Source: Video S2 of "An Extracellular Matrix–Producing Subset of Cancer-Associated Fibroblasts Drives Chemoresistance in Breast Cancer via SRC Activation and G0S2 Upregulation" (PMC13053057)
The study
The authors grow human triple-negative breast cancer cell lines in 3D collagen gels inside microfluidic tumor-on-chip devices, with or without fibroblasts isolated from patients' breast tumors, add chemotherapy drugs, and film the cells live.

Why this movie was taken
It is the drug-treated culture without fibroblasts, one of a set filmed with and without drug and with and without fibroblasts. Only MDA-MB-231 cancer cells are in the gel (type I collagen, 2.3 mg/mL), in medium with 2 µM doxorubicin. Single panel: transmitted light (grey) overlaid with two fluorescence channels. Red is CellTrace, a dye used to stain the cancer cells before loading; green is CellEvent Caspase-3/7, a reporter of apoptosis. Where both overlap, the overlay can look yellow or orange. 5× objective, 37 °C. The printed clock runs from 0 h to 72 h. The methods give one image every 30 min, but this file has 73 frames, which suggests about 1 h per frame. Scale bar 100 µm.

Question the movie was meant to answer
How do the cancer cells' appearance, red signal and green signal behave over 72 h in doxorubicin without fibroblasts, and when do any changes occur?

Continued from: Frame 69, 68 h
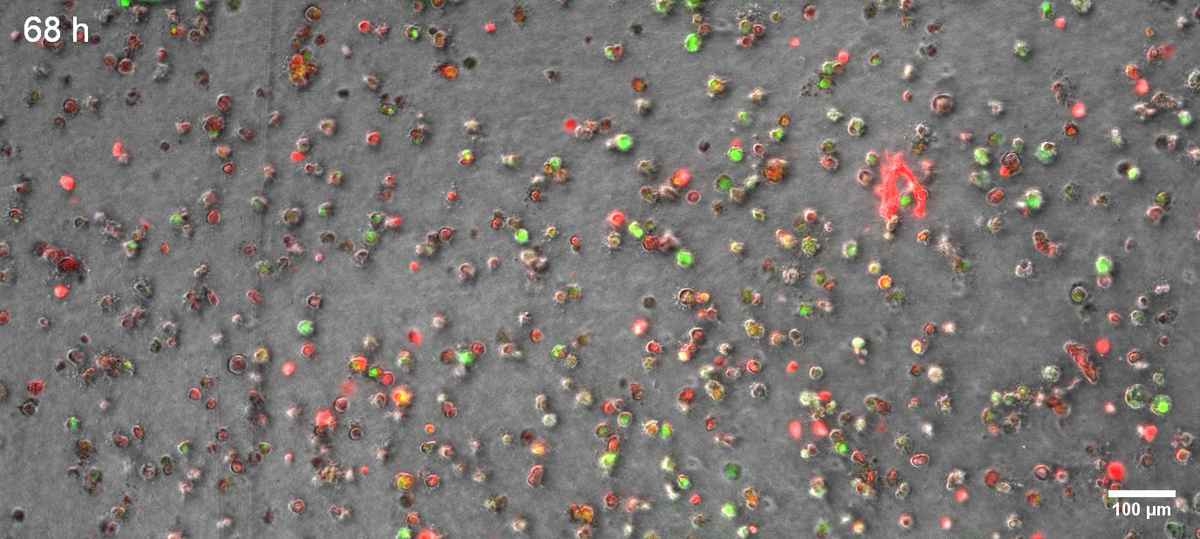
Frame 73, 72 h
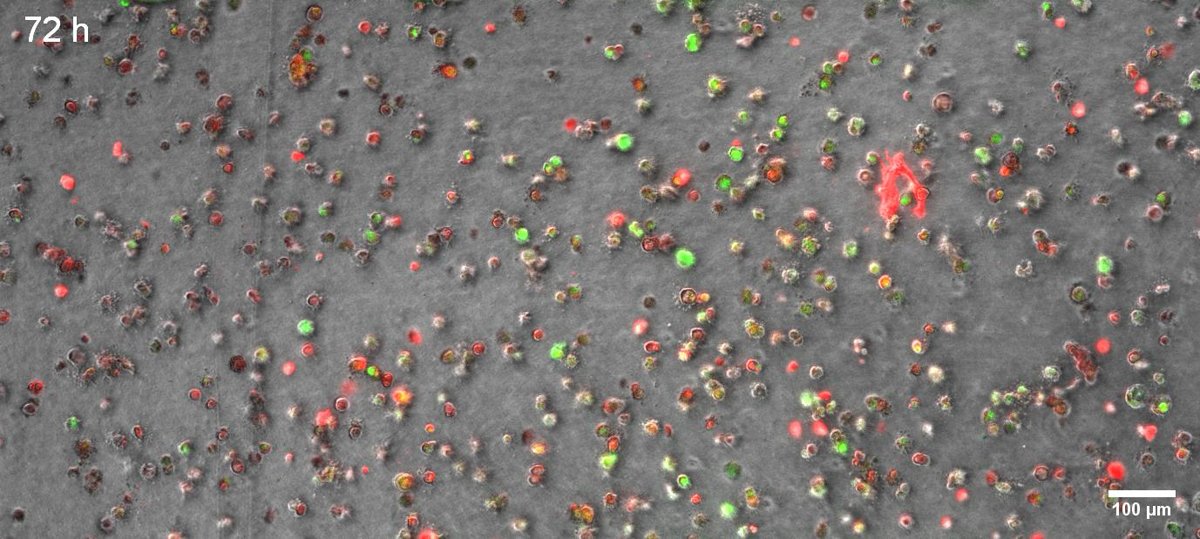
Doxorubicin-treated MDA-MB-231 cells are still dying asynchronously at 72 h, with new caspase reporting over the last four hours roughly balanced by reporter loss. Below and left of centre, a ragged cell with mixed signals brightens at 69 h and is a swollen, CellEvent-dominated body from 70 h. Another, above it, is compact and CellTrace-positive through 71 h, then ragged with CellEvent at 72 h, so disassembly and reporting again come within about an hour.

Losses are equally abrupt: a positive cell below centre is only a small CellTrace-bearing remnant by 69 h, its neighbour brightens and then loses CellEvent by 70 h, and one farther left does so by 71 h. These fit membrane rupture, although detachment of reporter-bearing fragments could contribute.

Over 72 h, most cells never visibly spread or multiplied, and many became ragged. About a quarter of the cells are clearly CellEvent-positive at 72 h, but roughly half have been positive at some time, so the final count understates cumulative death even though many positives keep their signal for a day or more. In the companion culture without drug, cells instead enlarge until they cover about half the field, and far fewer carry CellEvent at 72 h. Most of this death is therefore probably due to doxorubicin, although one field per condition cannot account for every cell.

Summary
Doxorubicin poisons topoisomerase II and breaks DNA. In other work, unrepaired damage drives mitochondrial caspase activation. Here, MDA-MB-231 cells alone in collagen die one by one rather than in a wave. At 0 h nearly all are round, smooth and CellTrace-positive, and only two clearly carry CellEvent. From about 3–4 h scattered cells bleb and fragment, many more by 9 h. CellEvent usually follows, rising mainly after 12 h to about 25 clear positives at 18 h and 53 at 32 h among nearly 500 cells. Gains and losses balance at 32–41 h, gains then lead until about 68 h, and balance returns by 72 h at about 120 positives. Some cells lose signal abruptly, several after swelling, probably through secondary necrosis without phagocytes, but many keep it for a day or more. A few cells extend thin protrusions early, but the population neither visibly spreads nor expands, and most cells are CellEvent-negative at 72 h. Without drug, cells enlarge and few light up.

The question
The cells change first in shape: smooth at 0 h, increasingly ragged from 3–4 h, and widely shrunken or fragmented at 50–72 h. CellTrace starts strong but uneven, then roughly halves in cells with and without CellEvent, while some bright bodies persist. It dims about as much in the untreated culture, so its decline does not report death. CellEvent rises from two clear cells at 0 h to a scattered minority at 19 and 32 h, and is brighter and more widespread at 50 and 72 h, mostly in the right half of the field. About a quarter of cells are clearly positive at 72 h, and roughly half have been positive at some time. The movie answers the question clearly for shape and the CellEvent trend, but only partly for exact death times and total death, because some reporter signal is lost and some ragged cells never light up. The untreated movie makes doxorubicin the likely main cause. With fibroblasts and drug, CellEvent appears to rise later, but one field per condition cannot establish protection.

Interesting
Blebbing often precedes CellEvent by hours, and some ragged cells never visibly light up. The reporter may lag, doxorubicin may compete for its DNA sites, or death may be caspase-independent. The mismatch is clear; its cause is uncertain. Test with a caspase inhibitor and a FRET caspase sensor that does not bind DNA.

Some cells swell, become intensely CellEvent-positive and collapse to pale remnants within hours (26–32 h, 63–66 h), whereas many stay positive for over 20 h, and a few lose signal without visible swelling. This suggests variable timing of membrane rupture; I am fairly confident. Caspase-3 cleavage of gasdermin E causes ballooning in other cells (PMC5216131) and acts in doxorubicin-treated MDA-MB-231 (PMC8419174), but nothing here reports it. Add a far-red membrane-impermeant dye, measure LDH release, and test gasdermin E or NINJ1 knockouts.

A few cells, such as the round cell near the bottom at 55–58 h, gain CellEvent without obvious prior fragmentation. They may be late-dying cells that survived the first damage, perhaps arrested, or may bleb below this resolution; I have low confidence. Track them at higher magnification with cell-cycle and DNA-damage reporters.

